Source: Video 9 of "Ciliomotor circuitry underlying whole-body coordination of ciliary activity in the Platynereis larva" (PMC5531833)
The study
The authors combine whole-body electron microscopy reconstruction of neurons, calcium imaging, transgenic labelling and laser ablation of neurons to study how the nervous system controls the cilia that the larva of the marine annelid Platynereis dumerilii swims with.

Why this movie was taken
It is part of the recordings of candidate cholinergic neurons that contact ciliated cells. A larva 30 h after fertilisation is held still between slide and coverslip; no drug or stimulus is mentioned. GCaMP6s, a calcium sensor (brighter when calcium rises), is expressed in all cells from injected mRNA and shown in grey in a single confocal panel. Printed labels, present in the first frame but not the last, mark cilia (of the prototroch, the main ciliary band), MC (a head neuron with two axons), and two ventral motor neurons, vMNsync and vMNasync. Recorded at 1.5 frames per second (about 0.67 s apart) and played at 45; the file may repeat frames. No clock or scale bar is visible.

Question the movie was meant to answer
Does calcium change over time in the labelled neurons and in the ciliary band cells, and how do any changes in the different cells relate to each other in time?

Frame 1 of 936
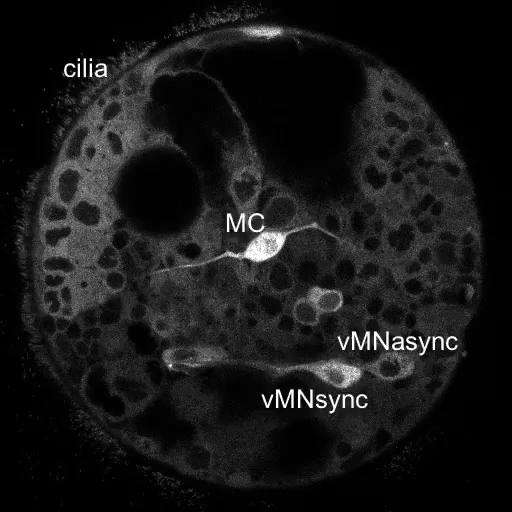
The Platynereis larva swims with the prototroch, a ring of multiciliated cells whose beating also gathers the thrust to keep it up in the water. Ciliomotor neurons contact these cells and set when the cilia beat and when the whole band stops. In earlier work on this larva, arrests coincide with calcium rises in the ciliated cells, and cholinergic neurons are thought to trigger them. MC, with its two axons, is well placed to reach both sides of the band, while the ventral motor neurons could tie the trunk to the same rhythm. With no stimulus given, the recording tests whether these cells are spontaneously active and whether they fire together or in turn, as the names vMNsync and vMNasync suggest.

At this moment MC has the strongest GCaMP6s signal, filling its soma and both axons, so it is probably in a high-calcium state. vMNsync and its process are moderately bright; vMNasync is dimmer, with a dark nucleus. The tissue beneath the cilia is only moderately bright, without an obvious band-wide calcium surge. One frame cannot separate activity from uneven sensor expression or focus, so changes within each cell will decide. Cilia fringe the body, but whether they are beating cannot be judged.

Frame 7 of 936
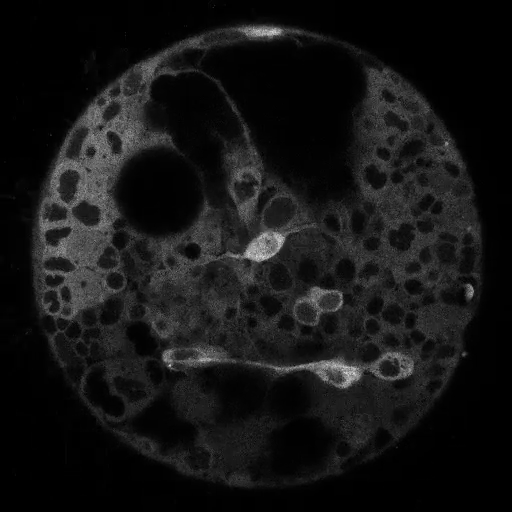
MC is coming down from an active bout. Over about four seconds, its GCaMP6s signal falls by about a third in the soma and fades further out along both axons. This supports the earlier reading of a high-calcium state, since sensor expression could not change so fast. The decline probably follows the end of firing, as calcium is pumped out and the slow sensor releases it. One of a pair of unlabelled neurons lying between MC and the ventral cells dims a little as well.

The vMNsync soma also dims, but less, while vMNasync brightens modestly. That would fit their names, although these changes are small and one transition cannot establish a rhythm.

The ciliary fringe goes from a visible, speckled coat to splayed strands on one side, then is almost lost. Slow or still cilia are easier for the scan to capture, so beating has probably resumed after an arrest. In that case MC's decline would coincide with release of the band. A flat surface cell at the end of the fringe dims by about a tenth, but the rest of the rim under the cilia holds its signal, so a calcium drop in the band itself remains tentative.

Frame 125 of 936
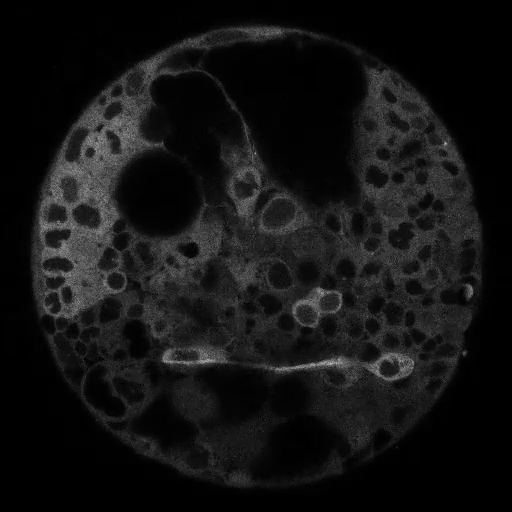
MC and vMNsync switch on and off together, while vMNasync does the opposite. Over roughly 80 seconds, if no frames are repeated, MC falls to background, fires a short bout that lights both axons, stays almost silent for about 25 seconds, then fires a long, strong bout and has faded out by now. vMNsync rises in both bouts, is most intense late in the long one, and is barely visible now. vMNasync stays bright while they are quiet, eases only slightly in the short bout, loses about 40% in the long one, and is recovering. Such opposition suggests that a shared rhythm excites one group and inhibits the other, though direct mutual inhibition is also possible.

The transverse process stays bright when vMNsync is dark and dims with vMNasync, so, contrary to my first note, much of it probably belongs to vMNasync or its partner on the other side. Ventral motor neurons of this larva are known to cross the midline (PMC12387772).

The cilia stand out for about seven seconds with the short bout and about 16 with the long one, and are lost to view when MC's axons are dark, so each bout brings its own arrest. The flat surface cell brightens slightly in the first and doubles in the second, then decays slowly. A stretch of rim under the fringe rises only a few percent, so band-wide calcium change remains unproven.

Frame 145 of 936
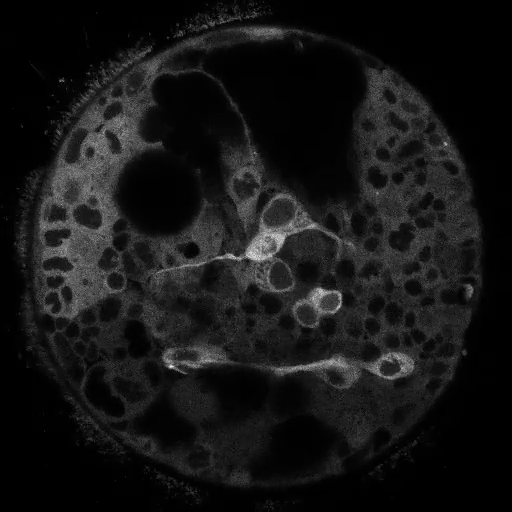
MC starts a new bout from silence, and the cilia stop with it. For about ten seconds MC is barely distinguishable while vMNasync brightens again. Calcium then rises first in MC's two axons, with the soma still dim, and about two seconds later fills the soma. This order fits spikes starting in the axon, though calcium also builds up faster in a thin process than in a large cell body.

Cilia become visible as the axons light and show as a fringe around much of the body once the soma is bright. This ties arrest to MC's onset as well as its end, though at this sampling cause and effect cannot be ordered. The flat surface cell brightens by about 40%, while the rest of the rim beneath the cilia rises at most a few percent.

A large unlabelled neuron touching MC abruptly fills with calcium about two seconds after MC's axons do, its neurite running close to one of them. It could share MC's input or be coupled to it, but one coincidence cannot decide.

The vMNsync soma brightens during the same onset, and a short process near the opposite soma lights up, perhaps its crossing axon or its partner's. vMNasync has eased by only about a tenth from its peak, so its opposition to MC is not instantaneous: inhibition may follow later, or its calcium may clear slowly.

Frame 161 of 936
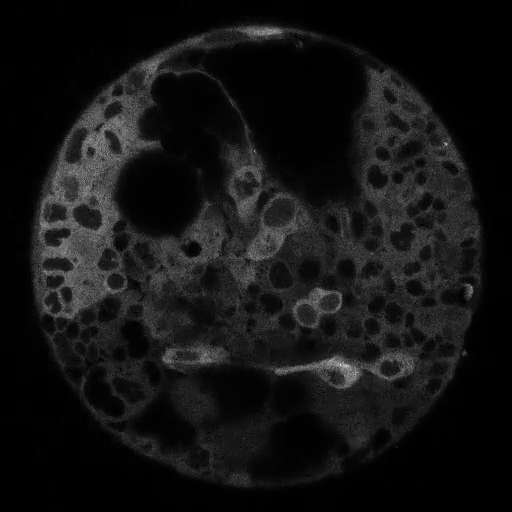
MC completes its bout and the cilia restart, within about 11 seconds if no frames are repeated. Its soma reaches peak GCaMP6s signal a few seconds in, then the axons fade first and disappear while the soma is still dimming. Thin axons load and clear calcium quickly, so they probably track firing better than the soma does. The ciliary fringe splays and is nearly lost while MC's soma is still bright but its axons are fading, so beating appears to resume as axonal output ends, supporting MC as a driver of arrest.

vMNsync climbs more slowly, peaks as MC's axons fade, and is still fairly bright now, so it shares MC's bout with a lag, through later firing or slower calcium clearance. vMNasync and the far part of the transverse process dim, showing the delayed opposition. The near part stays bright with vMNsync, so the process probably contains neurites of both cells. One of the two unlabelled neighbouring cells dims by about a third, the other hardly at all.

The flat surface cell brightens and remains bright after the fringe is lost, and a stretch of rim under the fringe stays a few percent above its earlier level. Both may be ciliated band cells whose calcium outlasts the arrest, as it does not simply track the fringe.

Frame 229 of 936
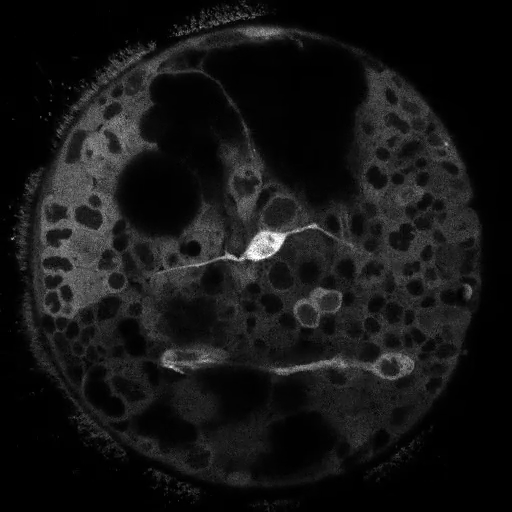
MC refires briefly, goes quiet, then starts a strong bout. About five seconds in, its axons refill while vMNsync is still bright, vMNsync brightens again, and the ciliary fringe returns for about five seconds, so even a small bout stops the cilia briefly. MC and vMNsync then fall to near background for some 23 seconds, the cilia stay lost to view as expected if they are beating, and vMNasync and its whole transverse process build up high calcium. This quiet phase is thus probably the swimming state.

Now calcium floods MC's axons and then its soma, and cilia stand out around much of the body. The vMNsync soma is still dark, which supports its lag and makes it unlikely to trigger this arrest. vMNasync has already lost about a third of its peak calcium, so its fall does not wait for vMNsync; MC, or an input shared with it, is a better candidate for the brake.

The flat surface cell dimmed during the quiet and is bright again, so it follows bouts with slow decay. One of the two unlabelled neighbours brightened just before and during MC's brief refiring, so it does not behave as part of a group inhibited by MC.

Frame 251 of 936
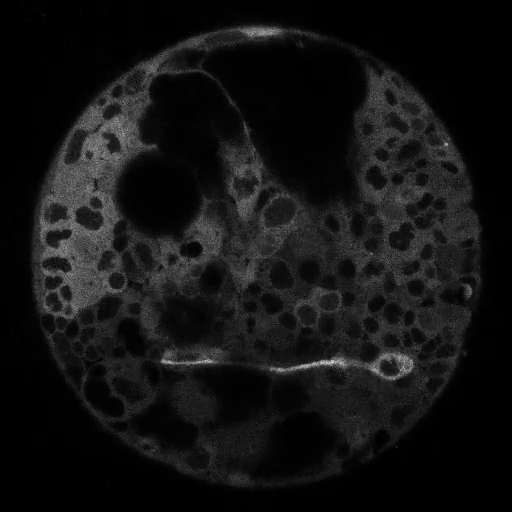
MC ends its bout and vMNasync starts to take over again, about 15 seconds later. MC holds high calcium for about seven seconds while the ciliary fringe stays visible. As its axons thin and its soma starts to fade, the fringe breaks up and is lost, so beating has probably resumed; MC then sinks to near background.

vMNsync begins to brighten several seconds after MC, peaks just before MC's axons collapse, and falls dark before the end. It is still bright when the fringe disappears, so its activity alone probably does not hold the arrest. Its quick fall also suggests that its longer signal after the earlier bout reflected MC's refiring more than slow clearance.

vMNasync reaches its lowest calcium while MC is still strongly active and recovers as MC and vMNsync fade. It is back to only about 70% of its level before the bout, so recovery from inhibition is still incomplete. The two unlabelled neighbours dim without recovering, so they do not follow vMNasync.

The flat surface cell reaches about three times its quiet level and decays slowly after restart. A stretch of rim beneath the fringe is also raised by nearly a tenth and stays so once the fringe is gone. These are the clearest signs so far of calcium in the band region outlasting an arrest.

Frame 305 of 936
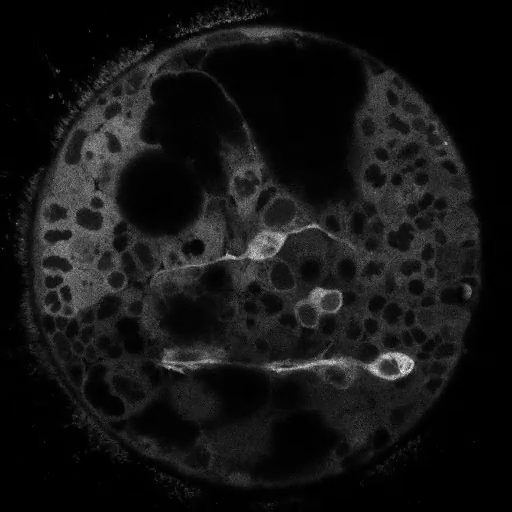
MC stays silent for about 33 seconds, again if no frames are repeated, then fires a strong new bout. No cilia are captured beside the body during the silence, as expected if they are beating. When calcium fills MC's axons and then its soma, cilia appear around much of the body, so a long swimming phase again gives way to arrest with MC's activity. The band tissue shows little rise yet.

vMNsync is dark throughout the silence and only faintly visible now, early in its usual lag behind MC. A second fine strand now separates from the transverse process, supporting neurites of more than one cell there. vMNasync climbs through the silence by about half and is at its brightest so far, although MC has been active for about three seconds, so this time MC's onset does not inhibit it at once.

The two unlabelled neighbours brighten while MC is silent; one peaks after about 12 seconds and fades, the other stays bright. Midway through the silence the large neuron beside MC and a cell across the head both brighten for a few seconds, with no cilia captured, so they probably follow a separate input. The flat surface cell dims during the quiet and has regained only about a third above its resting level, so its rise lags the arrest.

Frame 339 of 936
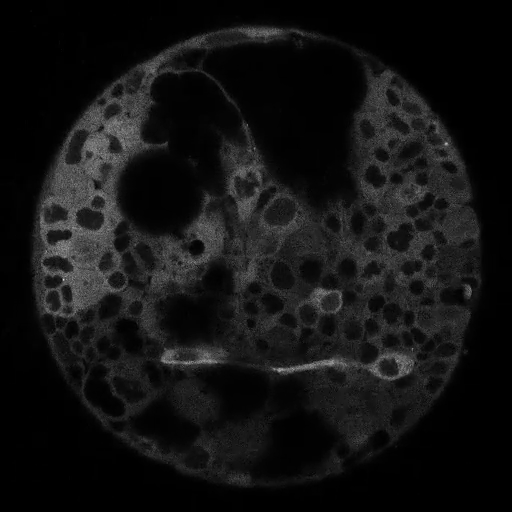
MC fires two strong bouts in about 23 seconds, the second shorter, and then falls silent. In the first, its soma peaks as its axons begin to thin and the ciliary fringe is then lost, so beating has probably resumed while somatic calcium is still high. After about seven seconds of rest the axons refill first, with a dim soma, and calcium reaches nearly the same level as before. The fringe comes back around much of the body for about five seconds. The second bout thus gives a full but shorter arrest, and the fringe goes again as the axons fade, linking arrest to axonal output.

vMNsync follows both bouts with a lag, nearly dark between them. The fine strand beside the transverse process appears with the first bout and disappears with it, so it probably belongs to vMNsync or its partner. vMNasync dims stepwise to about half and has hardly recovered, perhaps because closely spaced bouts prolong its inhibition.

The unlabelled neighbours fade through both bouts. The flat surface cell brightens with each bout and then decays, supporting its slower response.

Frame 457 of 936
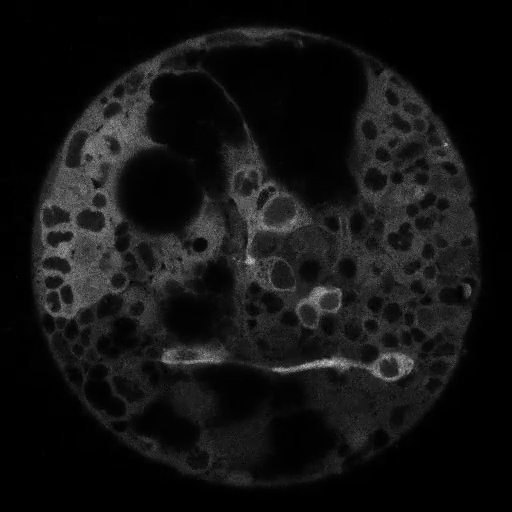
MC runs one full bout in this stretch of about 79 seconds, if no frames are repeated, after some 43 seconds of near silence broken by weak flickers. In the flickers its axons light faintly for about a second with a trace of cilia, so small outputs may only jar the band. vMNsync rises slightly during the later flickers, before MC's main bout. In that bout calcium fills MC's soma and both axons and a clear fringe stands out for about 11 seconds; MC is dark again afterwards and the cilia are lost. vMNasync strengthens during most of the silence, dims by about a third when MC and vMNsync are both bright, then recovers, so its stepwise loss was temporary.

A large unlabelled neuron next to MC fires abruptly late on, its soma and curved neurite filling with calcium while MC is silent. Its neurite fades before its soma, and no cilia accompany its activity, so despite its earlier coincidence with an MC bout it probably serves another circuit. A flask-shaped cell beside it brightens at the same time, along a thin process. Earlier, a cell across the head flared while MC was nearly silent.

The two unlabelled neighbours brighten during the quiet; one dims at the bout and recovers in parallel with vMNasync, the other hardly dims.

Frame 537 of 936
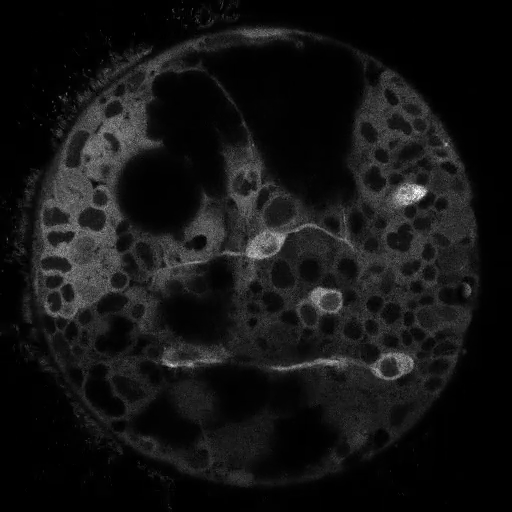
MC fires a weak bout, completes a full arrest cycle and starts another. A few seconds in, its axons light faintly and traces of cilia appear for about five seconds, while vMNsync stays almost dark. After some 16 seconds of silence, MC's soma and both axons fill with calcium and cilia appear along much of the body for about 11 seconds. The fringe is lost once the axons fade, although the soma is still bright. MC then goes dark, and now refires strongly as the cilia reappear, about 27 seconds after the previous onset if no frames are repeated. This repetition without a stimulus supports a spontaneous rhythm, although bouts vary in strength and spacing.

In the full bout vMNsync climbs slowly while MC's axons are lit and peaks as they fade; vMNasync is dimmest just after. vMNasync recovers in the next silence, and vMNsync is still dark at the new onset, consistent with its lag.

The two unlabelled neighbours peak before the full bout, then fade through it and stay dimmer when vMNasync recovers, so their coupling to it is loose. The large neuron beside MC and the flask-shaped cell fade. Across the head, another unlabelled cell brightens while MC is silent and is intense now; MC's new bout therefore did not start it, and it probably has a separate input.

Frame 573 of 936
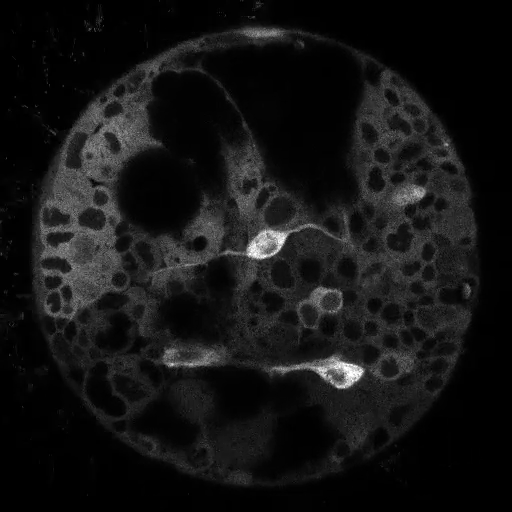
MC cuts one bout short, rests, then runs a longer one. The bout I called strong collapses within about five seconds: its axons vanish, the cilia are lost to view and the soma falls towards background. vMNsync hardly brightens, yet vMNasync falls by about 40% over the next few seconds and then rebuilds during MC's silence. A short MC bout can therefore stop the cilia and be followed by vMNasync's dimming without strong vMNsync activity, so vMNsync is probably not what inhibits vMNasync.

In the next bout MC fills with calcium and the fringe returns, with vMNsync rising within about three seconds. Now vMNsync is intense, vMNasync has dimmed again, and the fringe has broken into splayed strands although MC's soma and both axons are still bright. The cilia have probably begun to move, but one moment cannot show whether they have fully restarted or only slipped.

On the opposite side, a soma-like body brightened after the short bout, when vMNsync was dark, so it need not be vMNsync's partner. The flat surface cell brightens again. The cell across the head flares a second time as MC falls silent and fades through the new bout, supporting its separate input.

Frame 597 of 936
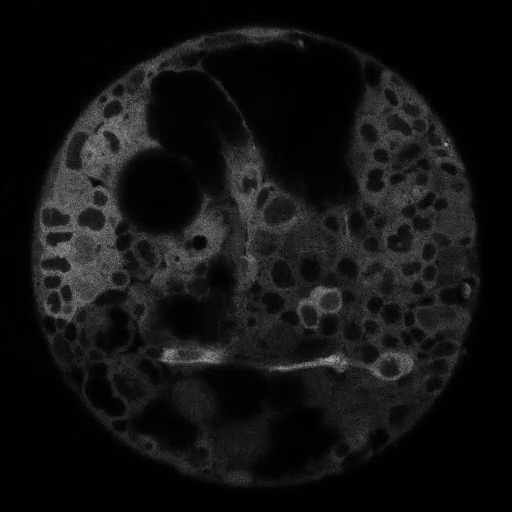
MC ends its bout and the larva returns to its probable swimming state, over about 16 seconds if no frames are repeated. MC's soma and both axons hold calcium for some three seconds, and a speckled coat of cilia is captured again along one flank. The splayed fringe of a moment ago was therefore a brief slip and not a lasting restart. By about five seconds the axons are gone, the soma has dimmed sharply and the cilia are lost to view, so arrest again ends with MC's axonal calcium.

vMNsync outlasts this transition, still bright once the cilia are lost, then falls to background by about 12 seconds. As it fades, vMNasync's soma recovers partly, in keeping with release from inhibition. The transverse process stays bright without vMNsync, now as a slim neurite reaching vMNasync, supporting that both cells contribute there.

The flat surface cell dims. The two unlabelled neighbours dip as the bout ends and then start to brighten. The cell across the head fades to about half, unrelated to this recovery.

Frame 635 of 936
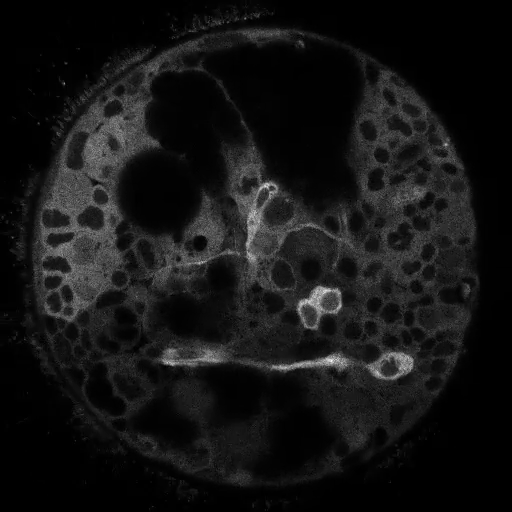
MC rests for nearly 25 seconds, if no frames are repeated, then begins a new bout as the cilia stop. No cilia are captured during the silence, as expected if they are beating. Now calcium fills both MC axons while the soma has barely brightened, and a fringe already stands out around much of the body. This again links arrest to axonal output rather than somatic calcium. The band tissue shows no clear rise yet, and the vMNsync soma is not clearly lit, consistent with its lag.

vMNasync doubles its signal through the silence, peaks some eight seconds before the fringe appears, then loses about a third while MC is still dark. MC's bout is therefore not the only brake on it; its own activity probably wanes as well.

The two unlabelled neighbours keep rising and stay bright at onset. The flask-shaped cell and its descending process also fill during the silence and hold their calcium, with no cilia captured until MC fires, so it probably serves another, perhaps sensory, pathway. The large neuron's curved neurite brightens only weakly and intermittently.

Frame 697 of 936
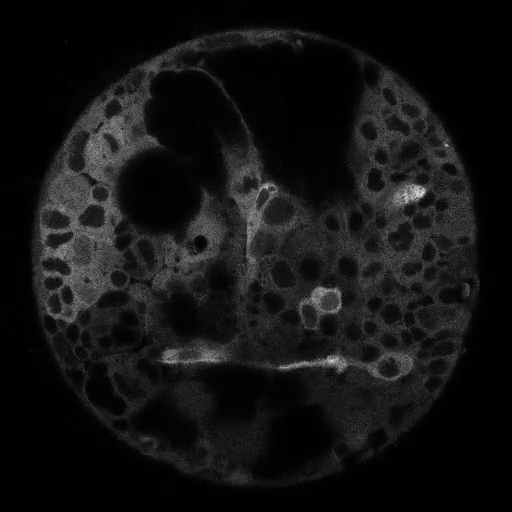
MC completes a full bout and then a shorter one, over about 41 seconds if no frames are repeated. Seven seconds in, calcium has spread from its axons into the soma, with cilia still caught along one flank; by 14 seconds the axons are gone, the soma is fading towards background and the fringe is lost, so beating has probably resumed. vMNsync lights late in MC's bout, lingers after its axons fade, then goes dark, while vMNasync dims and rebuilds over the next 13 seconds.

About 31 seconds in, MC fires again: both axons light, the soma follows weakly, and the fringe stands out around much of the body for about five seconds. vMNsync rises almost with the axons this time, so its lag varies from bout to bout. vMNasync then falls to about 60% of its rebuilt level and has started to recover.

The flask-shaped cell dims during both bouts and refills between them, much like vMNasync. This weakens my view that it serves a separate pathway; it may share the same inhibition. The two unlabelled neighbours also dim after the bouts, though one peaks late in the first. The cell across the head flares as MC falls silent, again suggesting its own input.

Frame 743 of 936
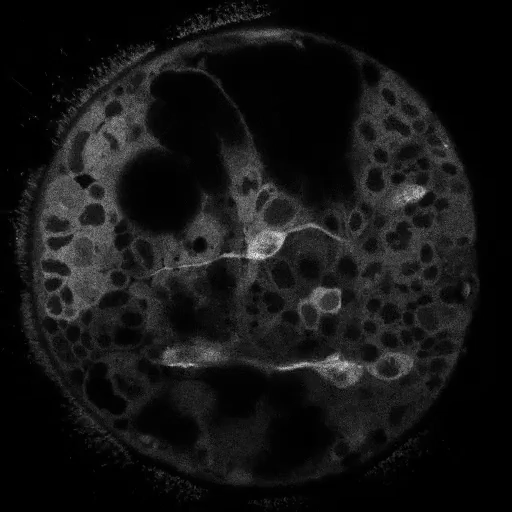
MC runs a complete arrest cycle, briefly refires, and starts another, with the two full onsets roughly 21 seconds apart if no frames are repeated. From silence, calcium fills its soma and both axons and cilia appear around much of the body for about seven seconds. The fringe is lost as the axons fade, so beating has probably resumed. A few seconds later MC's axons light weakly again and a thin fringe flashes up for about a second. MC then goes dark for several seconds and refires as the fringe returns.

vMNsync is only faint at the first arrest, peaks as the cilia restart, brightens again with the brief refiring and falls back. In the newest bout it is already bright within about three seconds of MC's axons lighting, so its lag is shorter here than in earlier full bouts. vMNasync dims as vMNsync peaks, rebuilds in the silence and is quickly dim again now, by about a third.

The flask-shaped cell holds calcium into the first bout, then fades and refills only weakly when vMNasync recovers fully, weakening my suggestion of shared inhibition. The cell across the head flares several times, between as well as during bouts, as expected for a separate input.

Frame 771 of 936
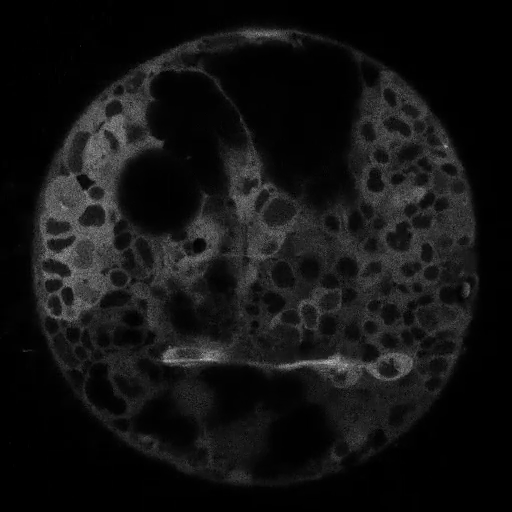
MC sustains its activity for about 15 seconds, if no frames are repeated, instead of firing one compact bout. Its soma brightens further at first, and both axons stay lit but weaker until about three seconds before the end; then the soma falls near background and only a trace of axon remains. The cilia do not stay fully arrested: the fringe thins to splayed strands within about four seconds, returns in part at least twice, and is lost at the end. Repeated weaker MC output probably gives partial or intermittent arrests, so axonal calcium does not guarantee a complete stop.

vMNsync climbs slowly, stays intense while MC is active, then falls sharply. vMNasync dims throughout this plateau and rebrightens as vMNsync falls, with signal restored along the transverse process, consistent with release from prolonged inhibition. The soma on the opposite side brightens only late in the plateau and stays bright after vMNsync falls, so it is probably not simply vMNsync's partner.

The two unlabelled neighbours end dimmer, one of them losing about half its signal, while a small cell beside them fills its arching processes, probably through separate input.

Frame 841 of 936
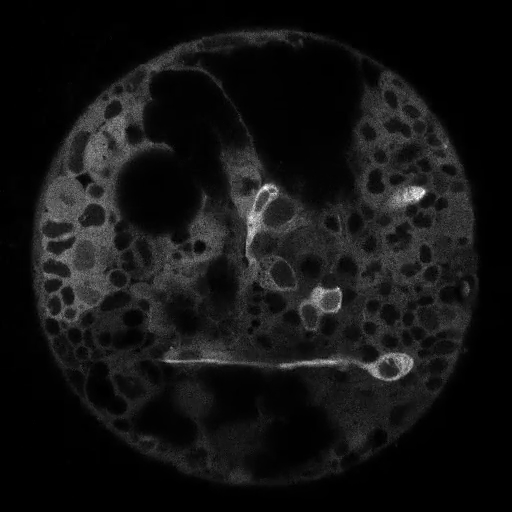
MC fires one modest bout in about 47 seconds, if no frames are repeated, and is otherwise silent, so the larva is probably swimming for much of this time. About 11 seconds in, calcium lights both axons and then the soma, and a thin fringe appears beside one flank for about five seconds; the axons and fringe are then lost while the soma fades. MC is dark now.

vMNasync recovers first, dims by about a quarter at MC's bout, then climbs to high calcium along its transverse process and holds it. vMNsync falls dark after the previous plateau and brightens only weakly with the new bout, so weak MC output recruits it little here. The opposite soma fades across the interval.

The flask-shaped cell and its descending process refill before MC's bout and strengthen long after it, further weakening shared inhibition. A vacuole-rich cell beneath MC lights up with the bout and glows again at the end, when MC is silent. The two unlabelled neighbours also keep rising, one falling back first. About ten seconds after the bout a small cell at the body edge brightens for some fifteen seconds, and the cell across the head flares late. These staggered responses suggest separate inputs.

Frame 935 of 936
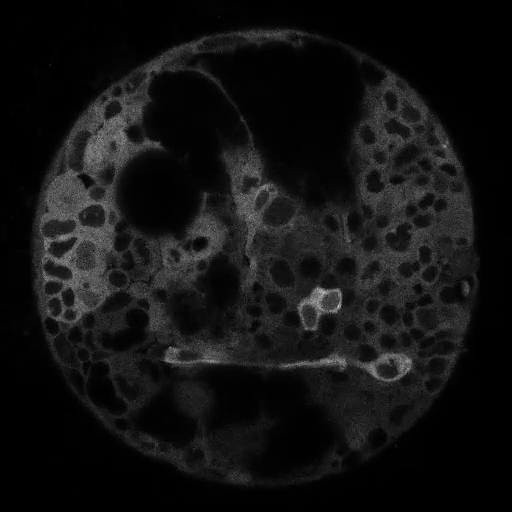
MC fires a faint bout and then a short one in about 63 seconds, if no frames are repeated, and the larva otherwise appears to be in its swimming state. About five seconds in, MC's axons light weakly for about a second with a trace of cilia, and vMNsync brightens slightly. About 19 seconds in, its axons and then its soma fill again and speckled cilia stand beside one flank for about four seconds; all are lost soon after. vMNsync rises almost together with MC here, so its lag is not fixed.

vMNasync loses about a third of its signal after the second bout, recovers over some 20 seconds and stays fairly bright along its transverse process to the end, when MC and vMNsync are dark. The recording thus closes on the same alternation, consistent with a spontaneous rhythm. The flat surface cell barely responds to these weak bouts, and no band-wide calcium surge appears.

The cell across the head flares once more and then fades towards background, and the flask-shaped cell declines slowly. The two unlabelled neighbours peak at different times, more than 20 seconds apart, supporting separate inputs.

